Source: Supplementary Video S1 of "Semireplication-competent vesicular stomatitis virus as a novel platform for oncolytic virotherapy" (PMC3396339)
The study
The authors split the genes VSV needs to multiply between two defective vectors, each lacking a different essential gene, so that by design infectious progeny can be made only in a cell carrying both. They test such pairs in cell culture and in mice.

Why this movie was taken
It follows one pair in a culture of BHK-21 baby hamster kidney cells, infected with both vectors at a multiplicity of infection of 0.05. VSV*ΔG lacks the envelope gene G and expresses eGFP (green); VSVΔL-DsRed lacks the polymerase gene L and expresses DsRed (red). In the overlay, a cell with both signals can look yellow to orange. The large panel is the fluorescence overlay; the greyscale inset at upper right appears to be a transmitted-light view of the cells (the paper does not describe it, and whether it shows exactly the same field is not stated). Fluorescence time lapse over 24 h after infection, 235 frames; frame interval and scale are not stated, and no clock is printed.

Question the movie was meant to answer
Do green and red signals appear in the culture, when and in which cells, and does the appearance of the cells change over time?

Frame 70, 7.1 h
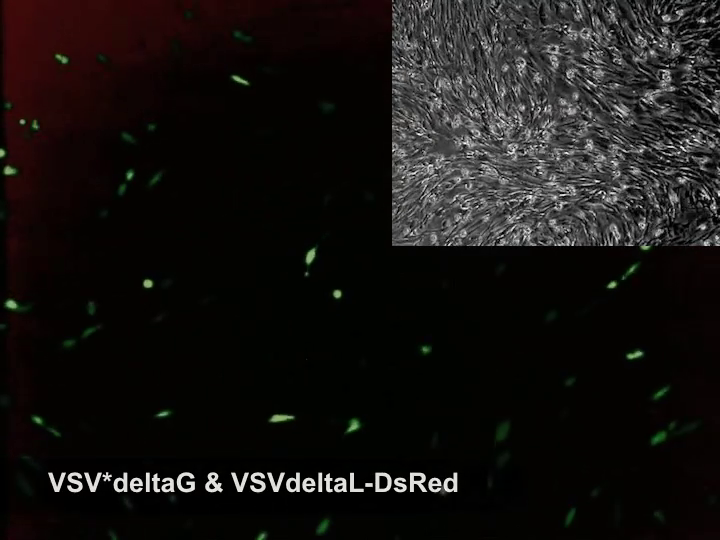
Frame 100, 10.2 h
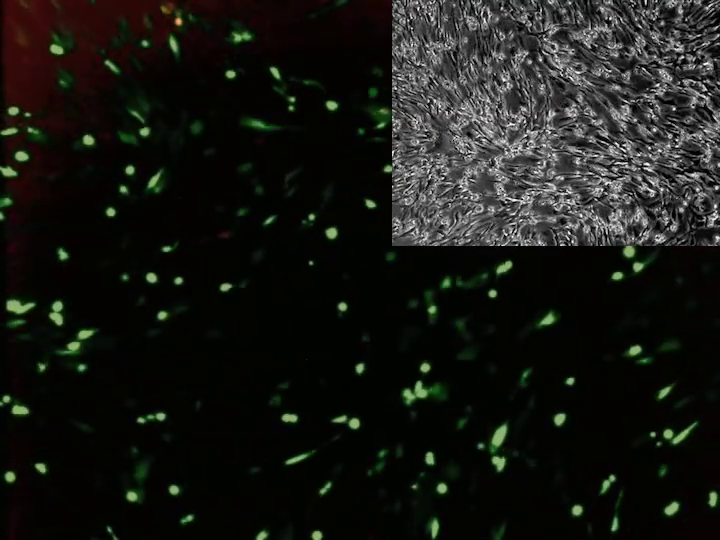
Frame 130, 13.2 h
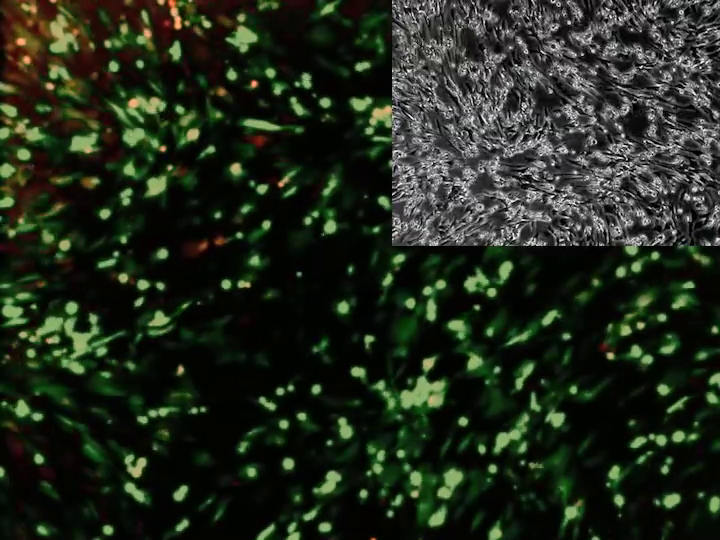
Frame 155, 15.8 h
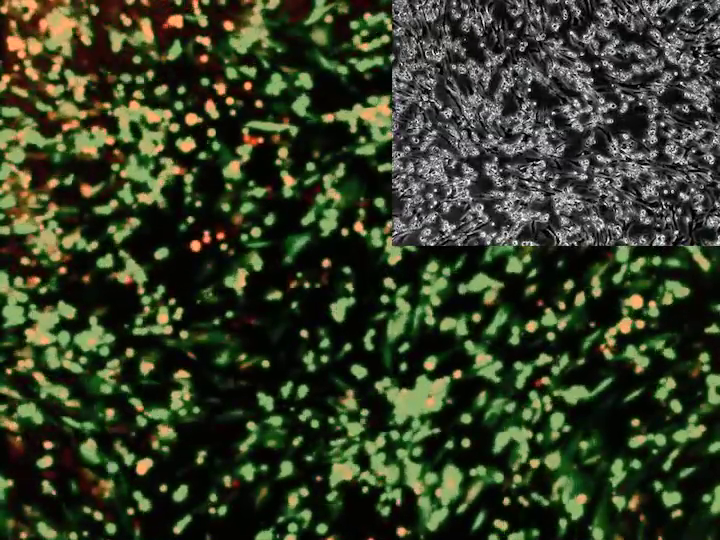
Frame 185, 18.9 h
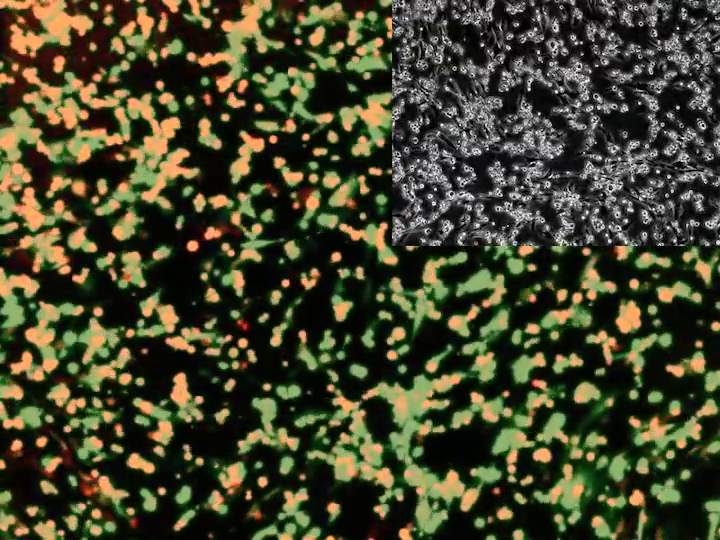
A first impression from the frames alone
DsRed-dominant cells stay spread for over six hours, then round up nearly together. Seen: faint elongated DsRed-dominant cells are visible from about 9-9.5 h, remain dim and spread at 15.1 h, and by 15.7 h have become a group of bright round bodies. Many eGFP-bright cells nearby are already round within a few hours of detection. Known: VSVΔL lacks its polymerase gene, and defective genomes that compete for a helper's polymerase can lower overall viral expression. Inference: these cells may be in an interference state, with abundant ΔL templates, scarce L and slow M accumulation, so cytopathic effect is delayed. The near-simultaneous collapse could mean a fresh supply of L by later VSV*ΔG entry, mechanical release as one neighbour detaches, or division of one infected cell into related cells on the same clock.

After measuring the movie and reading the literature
Red-labelled infected cells round late, cause untested
Three neighbouring, mainly red virus-infected cells stayed flat for about four to six hours and then rounded within about half an hour, but across 22 red and 291 green cells colour did not predict a longer wait, although so few red cells cannot rule out a modest delay.

VSV-infected BHK cells express their reporter, stay stretched for a while, then round up. The first reader noticed mainly red cells, presumably rich in the polymerase-deleted genome, that stayed spread for over six hours, collapsed nearly together, and might be in an interference state. What that reading needs most, viral RNA per cell, raw channels and a varied vector ratio, cannot be had from this movie. The mechanism is untested.

What is seen is three cells. A is clear by frame 92, B by about 105, C soon after; C compacts at 147-150 and B and A at 149-154. Only one of the three waited six hours; the others took about five and four. Nor did they stay dim: B's summed red signal rose about 17-fold and was flat before it rounded, so the flash at 15.7 h is mainly compaction and clipping. Their green component exceeds that of a redder cell nearby, so they are probably co-infected.

The test that can be run is delay against colour. With 22 red-dominant and 291 green tracks, red cells rounded at 0.75 times the green rate (95% interval 0.40-1.39) from first detection, and at 1.7 to 2.4 times from brighter thresholds. The direction depends on the threshold, so a colour-linked delay is neither shown nor excluded. One red-dominant cell rounded in 0.8 h. In the ΔG-only movie, with no interfering ΔL vector, seven of nine cells took 2.5 to 8 h to round and two were not called round. A long flat phase therefore does not require ΔL.

Evidence against my reading should be plain. Cell A is slow: 134 of 152 green tracks had been called round by its delay, and of the 18 others only four are clearly single, still elongated cells by eye. The automatic rule missed A and B, which I set by hand. A few dim, very red cells at lower left stay unrounded late.

The near-simultaneous collapse is within chance: 5.0% of 179 neighbour triplets rounded within six frames, against a shuffled 95% limit of 5.6%.

The paper reports progressive cytopathic effect and 99.55% ΔL progeny, likened to defective interfering particles, but no per-cell delay; Figs 1, 2 and S1 were opened. The nearest paper opened, PMC4984635, shows defective particles delaying VSV gene expression on BHK cells; it does not measure rounding. Verdict: three real cells, one slow, in an ordinary cytopathic sequence; ordinary variation is likelier (about 65%) than interference (about 20%).

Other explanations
1. ΔL interference state (few L, slow M) delays rounding: about 20%. For: ΔL is 99.55% of progeny and the authors compare it with DI particles; A is in the slow tail; at threshold 15 HR is 0.75; a few very red dim cells at lower left stay unrounded past frame 180 (seen by eye, not counted). Against: at higher thresholds red cells round no later (HR 1.66-2.37, partly driven by the glare corner); a fast red cell; long delays without ΔL; DsRed in B rises 17-fold, so viral transcription is not blocked. RNA not measured.

2. Fresh L from late VSV*ΔG entry triggers collapse: about 6%. For: B's unmixed green goes from about 10,500 (151) to about 15,600 (154). Against: red is clipped then, so unmixing is unreliable; green was present from about 110 and rose gradually; red was flat. Not excluded.

3. Shared clock of daughter cells, or mechanical release by a neighbour: about 6%. For: adjacent cells; local synchrony 5.0% v 2.6% shuffled. Against: within the shuffled 95% limit (5.6%), and spatial spread of infection would also raise it; onsets differ (88, 100, 105-110). Lineage before fluorescence cannot be seen.

4. Display artefact for the morphology itself: about 3%. The shape change is visible frame by frame, but saturation, the blur of B, and a green neighbour beside or over A (frames 104-140) make it look more sudden.

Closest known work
Nearest opened: PMC4984635 (in part): VSV-DsRed-Express with DI particles on BHK-21. Same: VSV, BHK, live fluorescence, defective genomes competing; higher DIP input delays viral gene expression and makes spread slow and patchy. Differs: DIPs unlabelled, readout is reporter onset and plaque spread, not time to rounding.
PMC4474437 (opened in part): M proteins expressed alone cause time-dependent rounding of BHK cells; no defective genomes.
PMC3396339 (source, opened): CPE and ΔL dominance, no single-cell delay.
PMC2955718 (abstract only): VSV/DI population dynamics on BHK.
What would be left as new is a rounding delay tied to the ΔL:ΔG reporter ratio in single cells; I found no paper measuring it (7 searches, titles and abstracts), but this movie does not establish it either.

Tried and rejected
Automatic tracking of 418 faint-onset cells with a shape and brightness rule for rounding. It finds visible cases (254,88 and 265,137) but misses crowded cells and missed A and B. 'Not called round' is weak evidence: only 4 of 18 such green tracks at 63 frames were clearly single elongated cells by eye, so my first wording, 'many green cells waited as long', was narrowed.
Colour-dependent delay: four thresholds, two colour cuts, with and without the glare corner, 16 comparisons. The intervals excluding 1 (threshold 70, all, red faster; and one based on a single red track at threshold 100) were not adopted.
Red-green unmixing is limited by the pale, clipped overlay.
Synchrony tested by shuffling: inside the null.
No gap or jump between frames 141 and 156. Inset texture changes gradually, with no culture-wide step at 15.1-15.7 h. Tracker rounding calls peak at 132-143, before the cluster, but fall later with track loss, so they cannot time a wave.

